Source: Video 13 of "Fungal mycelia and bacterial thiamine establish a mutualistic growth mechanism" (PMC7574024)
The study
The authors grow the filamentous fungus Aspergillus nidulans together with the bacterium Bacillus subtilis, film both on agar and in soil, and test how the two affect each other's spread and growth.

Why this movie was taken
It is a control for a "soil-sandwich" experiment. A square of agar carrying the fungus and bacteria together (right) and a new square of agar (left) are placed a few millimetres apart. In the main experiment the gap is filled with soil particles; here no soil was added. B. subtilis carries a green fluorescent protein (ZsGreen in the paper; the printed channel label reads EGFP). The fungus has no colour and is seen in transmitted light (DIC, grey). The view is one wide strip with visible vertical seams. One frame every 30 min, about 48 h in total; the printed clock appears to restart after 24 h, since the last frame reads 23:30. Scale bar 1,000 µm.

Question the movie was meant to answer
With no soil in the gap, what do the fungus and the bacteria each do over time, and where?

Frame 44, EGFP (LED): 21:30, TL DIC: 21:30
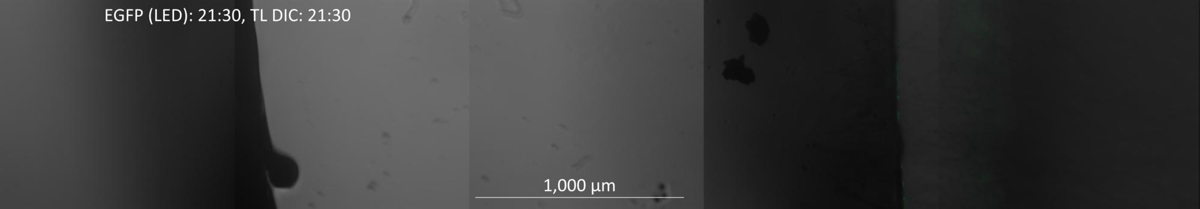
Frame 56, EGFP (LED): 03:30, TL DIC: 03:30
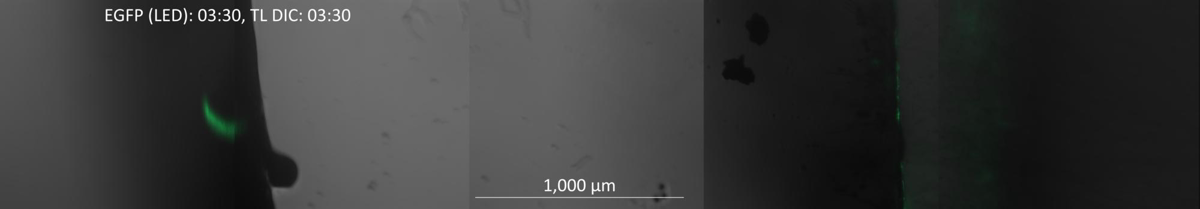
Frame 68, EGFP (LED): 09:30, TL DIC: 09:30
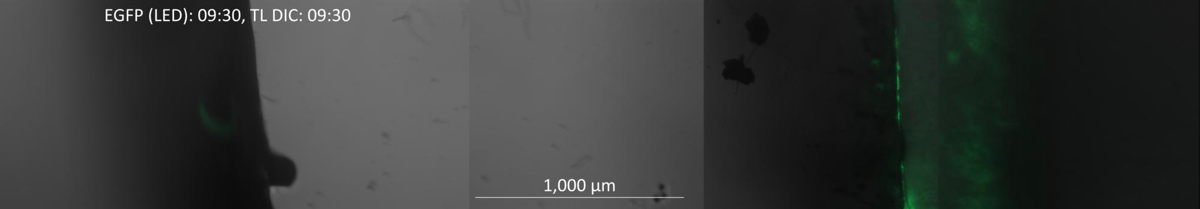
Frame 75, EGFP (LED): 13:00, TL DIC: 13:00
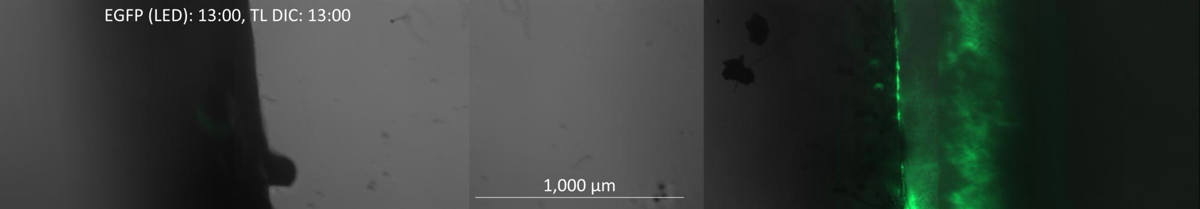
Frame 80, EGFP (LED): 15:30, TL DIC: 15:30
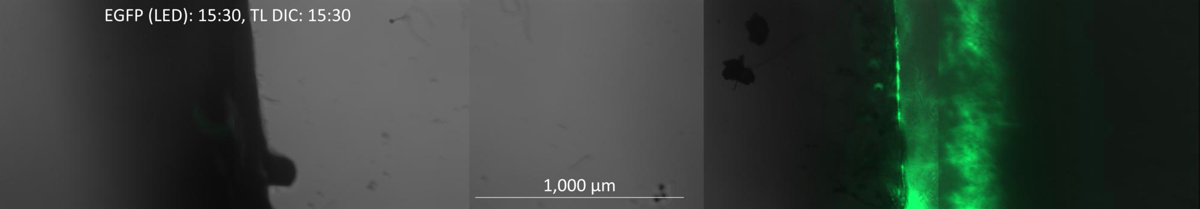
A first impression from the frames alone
Isolated ZsGreen crescent on the far block brightens for hours, then fades in place. The frames show a curved ZsGreen patch about 0.2 mm long, with no fluorescent trail in the gap. It becomes visible around frames 46-47, peaks near frame 58 and is almost gone by frame 75, with little change in shape. The much larger source population keeps brightening throughout this fall, so a simple reflection or scatter ghost of the source is unlikely. A few founders may have arrived by an unseen film, along unseen hyphae or during setup, grown in a confined liquid crescent and then dispersed, lysed, sporulated or drifted out of focus. One caution is that its gap-facing end lies almost at a tile seam, so its true extent and shape are uncertain.

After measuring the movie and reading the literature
Unreported bacterial patch blooms and fades across gap
In the one no-soil control movie, a small crescent of green bacteria grew on the agar block said not to be reached, then faded about tenfold without spreading, and fungus appeared beside it; carry-over at set-up is the likeliest source, but neither the source nor the cause of the fade was tested.

What could not be tested comes first: there is one no-soil movie, no bacteria-free block, no z-stack and no plating. The route, the identity of the cells and the cause of the fade are therefore inferences.

What is seen is one event. A green crescent about 0.2 mm long appears on the far block at 22.5 h, peaks at 28.5 h, and falls to 11% of its peak by 37 h, with a remnant to the end. The source keeps brightening meanwhile. A blur test excludes focus loss: blurring widens the patch two- to threefold, while the real patch keeps its width and simply dims. Nothing green appears elsewhere on the block, so gradual spreading is not supported either. The patch creeps about 75 µm inward, partly with the shrinking block, and is cut by a tile seam.

The first reader missed the fungus. A hypha emerges from the far block at 29 h, within an hour of the turning point, and many follow. Four filament pieces show in mid-gap. Both organisms were on the side said not to be reached by bacteria.

Arrival is unsettled. In fungus-free V12, 4 of 12 spots, the isolated colonies on the inoculated block, become visible at 21-22 h, like the crescent; the other 8 appear at 27-32 h, and V12 colonies grow about three times more slowly. In V11 hyphae reach the far side by 17.5 h and green follows only at 41 h, whereas in V13 green precedes visible hyphae. I favour carry-over at set-up, at about even odds, over unseen hyphae at one in three.

The cause of the fade is also open. Two V11 regions fade to 2% and 15% of peak, and none of 12 V12 spots fades so far; but none of 9 V13 source spots beside fungus does either. Fungus alone is thus not enough. Lysis, sporulation, loss of fluorescence, or wholesale drainage of the pocket remain.

The paper states that no bacteria passed the gap, and Fig S8C is cropped short of the far block; panels A and B concern other movies. The nearest paper opened, PMC13637486, shows bacteria trapped in liquid patches by hyphae, but not this bloom and fade in the passages read. The value is mainly a caution: this single control is not clean evidence that nothing crosses an empty gap.

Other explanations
1. Bacteria came with hyphae crossing above the focal plane or outside the strip, about 33%. For: 4 filament segments in the gap, three at frames 27-53; far-side fungus from 29 h; V11 hyphae reach the far side by 17.5 h. Against: green precedes the first visible far hypha by 6 h; in-plane source hyphae stay near the source from about frame 19-25; zero gap green; the segments are not joined to either block and at least one lies by a speck present early, so could be a germling.
2. Film or seepage under the blocks, about 12%. For: films carry bacteria without fungus (PMC9476585). Against: no green or meniscus spanning the gap; no populated soil gap in V12.
3. Reflection or scatter of the source, under 3%: source rises about twentyfold while patch falls about tenfold.
4. Focus drift, under 5%: blur test fails.
5. Bleaching as main cause, under 7%: V12's 4 isolated colonies keep 0.85-1.00 of peak under repeated imaging, but their dose is unknown.
6. Fungal autofluorescence, under 5%: patch fades as hyphae increase.

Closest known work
Nearest opened: PMC13637486 (passages). Pseudomonas putida with Pythium on a chip gathers in liquid patches and at their edges, is usually absent from patches not connected by films, and is trapped in pools by hyphae (8 of 26). Same: bacteria in a local patch with hyphae near. Differs: organisms, connected films; no isolated bloom followed by tenfold fade in the passages read. What is left as new: only the single isolated bloom-and-fade on a block reported as unreached.
PMC7574024 (source, opened): same movie, states that no bacteria crossed.
PMC9476585 (passages opened): films without fungus carry bacteria; bears on the film rival.
Abstract only: PMC6824842 (survival in microdroplets), PMC7798453 (B. subtilis on hyphae), PMC8292388 (soil chips).

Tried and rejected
Focus loss (blur simulation fails). Outward spreading as the main fade (width constant, nothing green elsewhere on the block). Source ghost, repeated frames, stage drift. Circle fit for a receding meniscus: centre and radius changed together (r 40 to 20 px, rms 3-4 px), so no meniscus is claimed. Automatic front detector for source hyphae found nothing although hyphae are visible, so it was discarded and the front was read by eye. Far-block DIC texture in V13 was uninformative. 'Co-culture always fades, monoculture never' was tested and dropped: V13 source spots beside fungus keep 0.29-0.99, and V12 edge-region spots without fungus fall to as little as 0.51. V12's late haze on its far block (0 to 14 at 42-48 h) has posterised contours, treated as display background.

